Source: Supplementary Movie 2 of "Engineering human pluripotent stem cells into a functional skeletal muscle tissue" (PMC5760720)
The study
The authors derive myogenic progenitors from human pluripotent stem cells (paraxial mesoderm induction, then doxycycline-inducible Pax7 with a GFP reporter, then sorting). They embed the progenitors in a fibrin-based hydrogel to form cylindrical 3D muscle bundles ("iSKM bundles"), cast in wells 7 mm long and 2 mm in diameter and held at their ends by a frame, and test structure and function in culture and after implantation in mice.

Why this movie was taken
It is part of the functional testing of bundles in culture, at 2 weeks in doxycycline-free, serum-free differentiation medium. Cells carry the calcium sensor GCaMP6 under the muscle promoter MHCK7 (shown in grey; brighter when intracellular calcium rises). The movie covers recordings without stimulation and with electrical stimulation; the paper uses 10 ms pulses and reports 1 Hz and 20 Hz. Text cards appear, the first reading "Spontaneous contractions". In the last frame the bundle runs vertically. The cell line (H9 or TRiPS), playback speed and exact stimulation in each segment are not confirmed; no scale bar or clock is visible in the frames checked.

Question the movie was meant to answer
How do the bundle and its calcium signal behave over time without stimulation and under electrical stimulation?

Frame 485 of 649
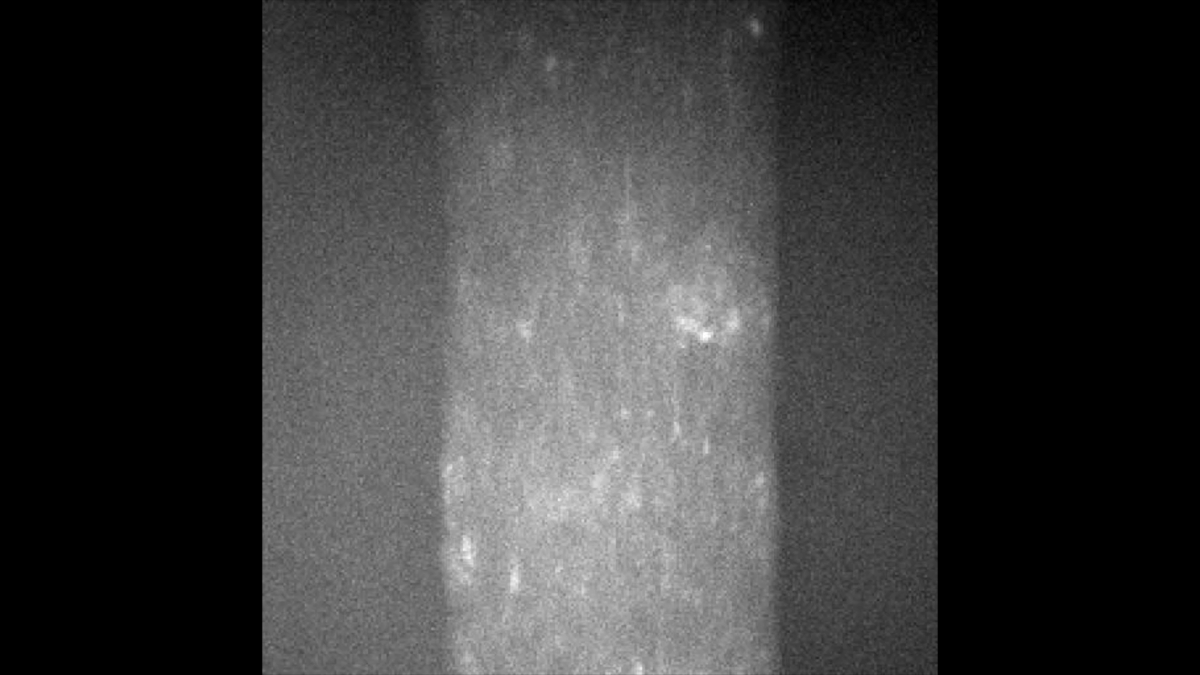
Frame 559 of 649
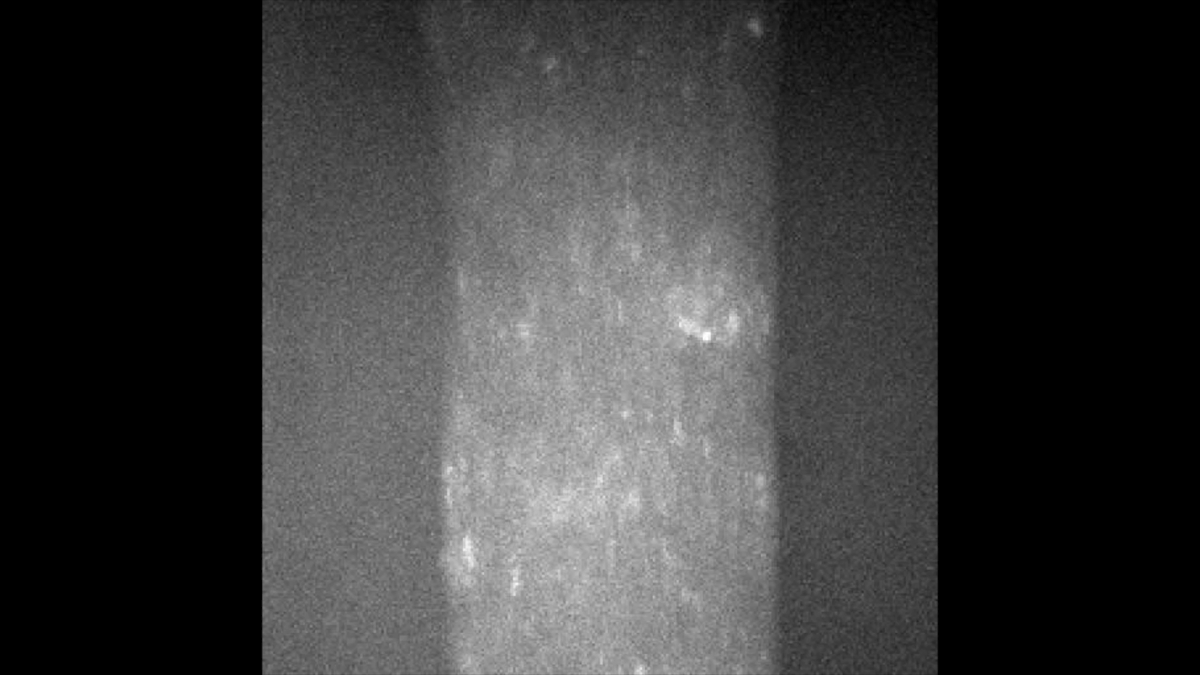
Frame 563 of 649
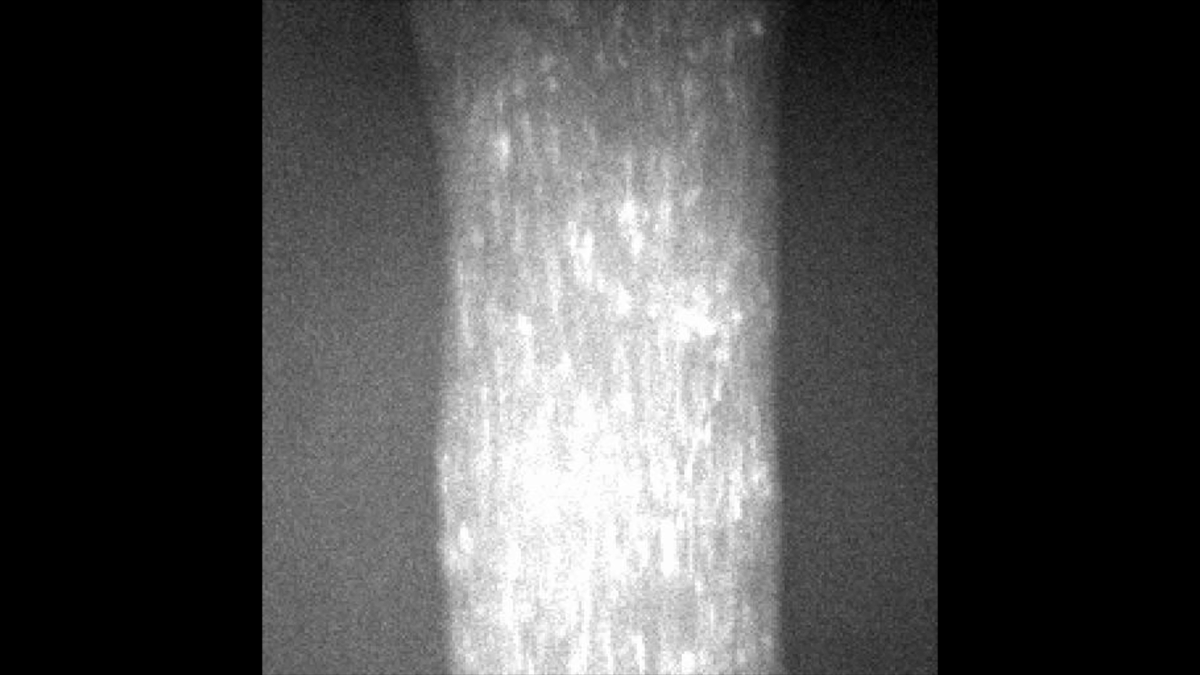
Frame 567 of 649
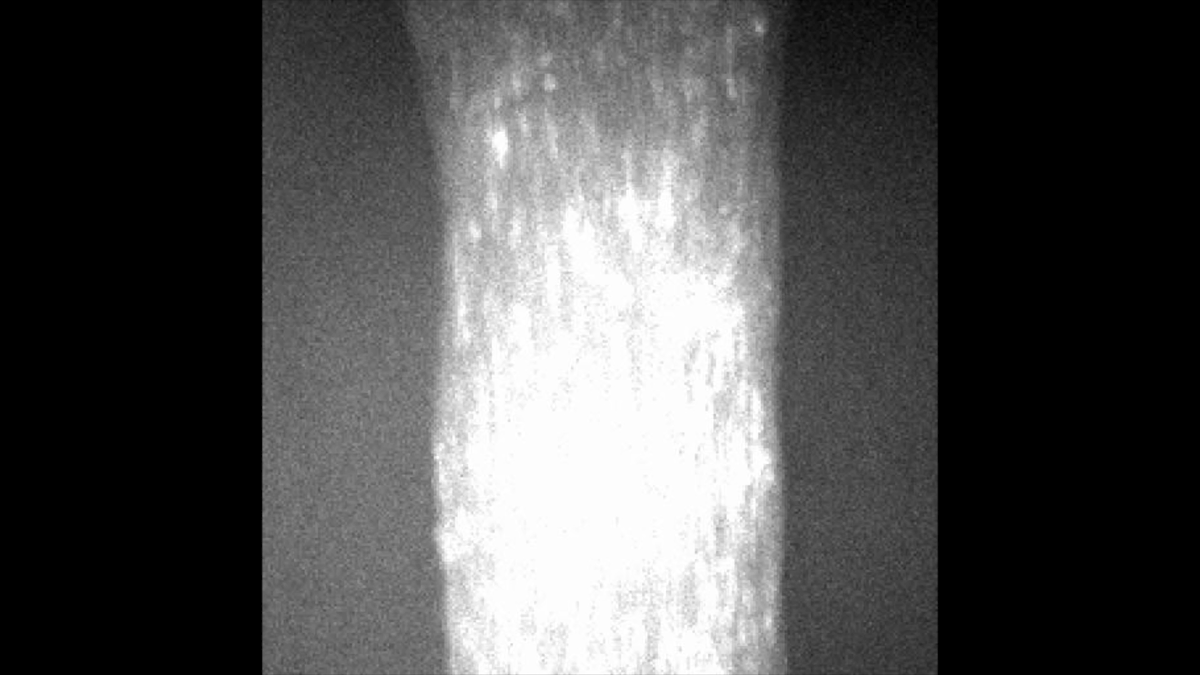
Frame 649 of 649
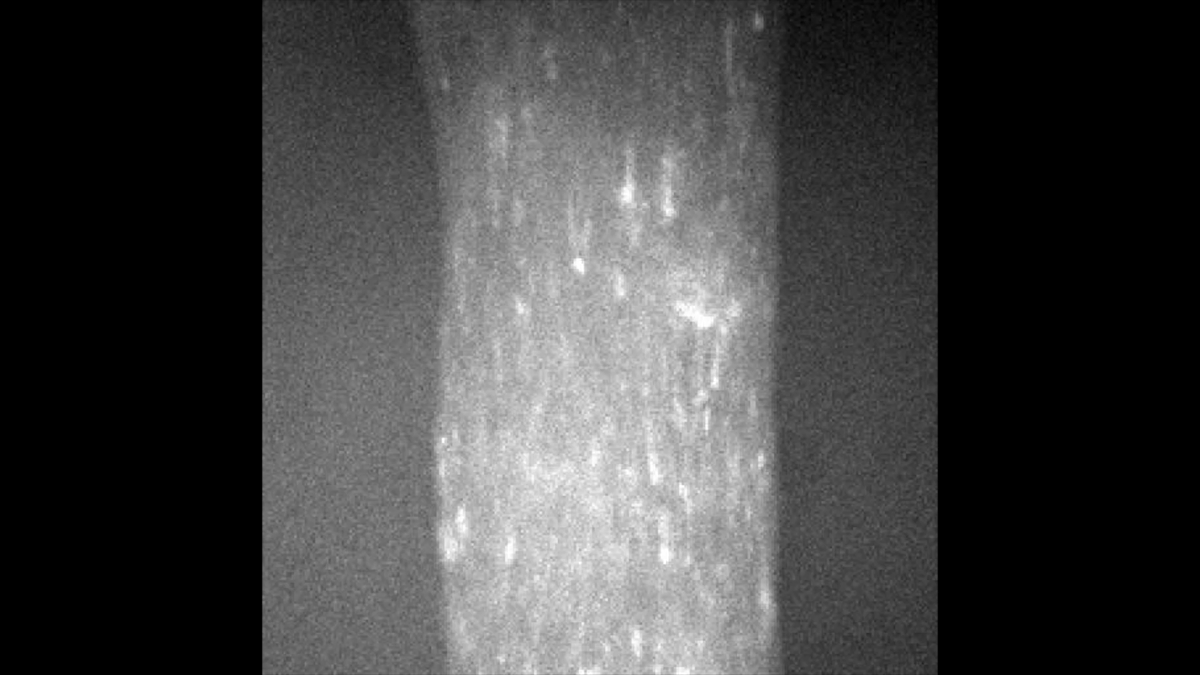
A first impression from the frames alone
After the 20 Hz response, individual myotubes stay bright, mostly on one side of the bundle. Seen: when the bundle-wide GCaMP6 signal has mostly fallen, narrow axial streaks outshine their neighbours. They were not prominent at rest before the train, and most lie in the half that contains the persistent cluster. Known: SERCA isoform and content, store leak and continued firing all set how fast calcium falls. Inference: tetanic loading may expose a subset of myotubes with weak re-uptake, leak, calcium entry after store depletion, or firing after the pulses end. Their grouping suggests a local cause such as stress near the cluster, regional maturity or field geometry. Uneven focal depth is an alternative.

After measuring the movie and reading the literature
Some muscle cells stay calcium-bright after strong stimulation
After a rapid train of electrical pulses, most lab-grown human muscle cells dim again within about a second, but in one flat-culture movie some patches stay bright or light up only as the others fade, and a similar but less certain pattern appears in one muscle bundle.

Muscle cells must pump calcium away after each activation. The first reader noticed that, after the 20 Hz response of one bundle, a few myotubes stayed bright while neighbours dimmed, mostly on one side.

The streaks are real. They emerge as the bundle fades and were faint or absent before the train. After motion correction the four strongest exceed their surroundings by 52-66 grey levels, against -2 to 10 at rest and 5 to 24 at a similar stage of 1 Hz decay. Uneven sensor expression is a poor explanation for these four. The side bias is not firm: significant at two of seven thresholds, and both halves fade at nearly the same rate.

The bundle does not prove slow recovery. Of eleven tracked sites, four retained more signal than 95% of random windows, but all four were clipped; of three unclipped sites none did. Five of eleven had not fallen properly by mid-decay of a twitch either, so the effect is not exclusive to the train. The tissue is still displaced 8-32 pixels at the end, so different cells may be in focus, and recording stops about 28 frames after the train.

The monolayer movie removes motion after the train. Most responding pixels fall from 26 to 2.7 units; 17 patches hold at about 16; 20 patches barely respond during the train, then reach 12 and stay there. The late rise begins roughly as the fast cells start falling. These are patches, not verified cells, from one movie and one train. Their timing on the right is loosely ordered by distance from a spot that becomes very bright, but the test was chosen afterwards, six of fourteen large patches lie on the left, and one left patch is the earliest. Spread from the spot is therefore not claimed. The implant movie shows no clear equivalent.

The best reading is heterogeneous calcium recovery: well shown in one monolayer, moderately likely in the bundle. The cause is untested: weak re-uptake, a slow messenger signal, or leak from 10 ms, 3 V/mm pulses. A role for the bright cluster is not demonstrated.

The paper averages whole bundles and plots one trace returning near baseline. Slow decay in human myotubes and slow signals after 20 Hz are known; what may be new is fast, persistent and late behaviour side by side. A longer, unclipped recording with a leak dye, apyrase and reversed polarity would separate the mechanisms.

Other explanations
1. Strong sensor expression. Unlikely for the 4 strongest streaks (about 5%): not seen at rest or in proportion in twitches.
2. Focus or depth shift in the still-shortened bundle. About 30% as a sufficient explanation there; displacement 8-32 px. It does not explain Movie 1 (about 0 px after the train).
3. 8-bit clipping. Explains part of the growing contrast at 631-641 and biases retained fractions upward. Some streaks remain clipped at 649; clipping can only understate their height there, but it makes their decay rate unmeasurable.
4. GCaMP6 saturation or slow off-rate in the highest-calcium cells. Open for persistent cells; does not fit Movie 1 late patches, which barely respond during the train.
5. Continued firing after the pulses. Not tested.
6. Electroporation or damage leak. Open, perhaps 35% for the Movie 1 late patches; a right-edge spot goes from dim to clipped by frames 649-651. Against a single source there: late patches also occur on the left.

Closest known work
NEAREST OPENED: PMC4545874. Human myotubes decay about six times slower than adult fibres after a 70 Hz train (888 vs 146 ms); about half of myotubes respond; attributed to little SERCA1/2. Same: slow, immature post-train decay. Differs: a mean time constant; the passages read do not describe persistent or late-onset cells beside fast ones.
PMC7870689 (opened): slow calcium signals after 20 Hz through ATP release, purinergic receptors and IP3, citing Araya 2003. Same: 20 Hz and a slow, possibly paracrine signal. Differs: adult mouse fibres, gene-expression readout.
PMC2217318 (Araya 2003): tried, not in the open collection, so whether it already shows late cells is unknown.
PMC11336985 (opened): dysferlin-deficient myobundles, bundle-level amplitude only in the passages read.
PMC3990038, PMC4827232, PMC4337710, PMC8588460: abstracts only.
LEFT AS NEW: only the side-by-side fast, persistent and late behaviour in one field of hPSC-derived myotubes.

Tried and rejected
- Laterality as a firm result: threshold-dependent, uncorrected.
- Decay constants for individual bundle streaks: not fitted, because of clipping and the short tail; the unclipped substitute test was 0 of 3.
- Left/right difference in bulk decay: negligible.
- 'Ordinary twitch decay' as a general rule: fails for 5 of 11 sites at frame 389.
- First Movie 1 clustering gave 1 Hz values of 9-17 because a title-card frame entered the baseline; recomputed in a check.
- The Movie 1 1 Hz clip repeats one cycle every 40 frames with identical values, so it is one response, not three.
- Movie 4 as a repeat: no clear holdouts.
- Spread from the bright spot: post hoc, with contrary patches.

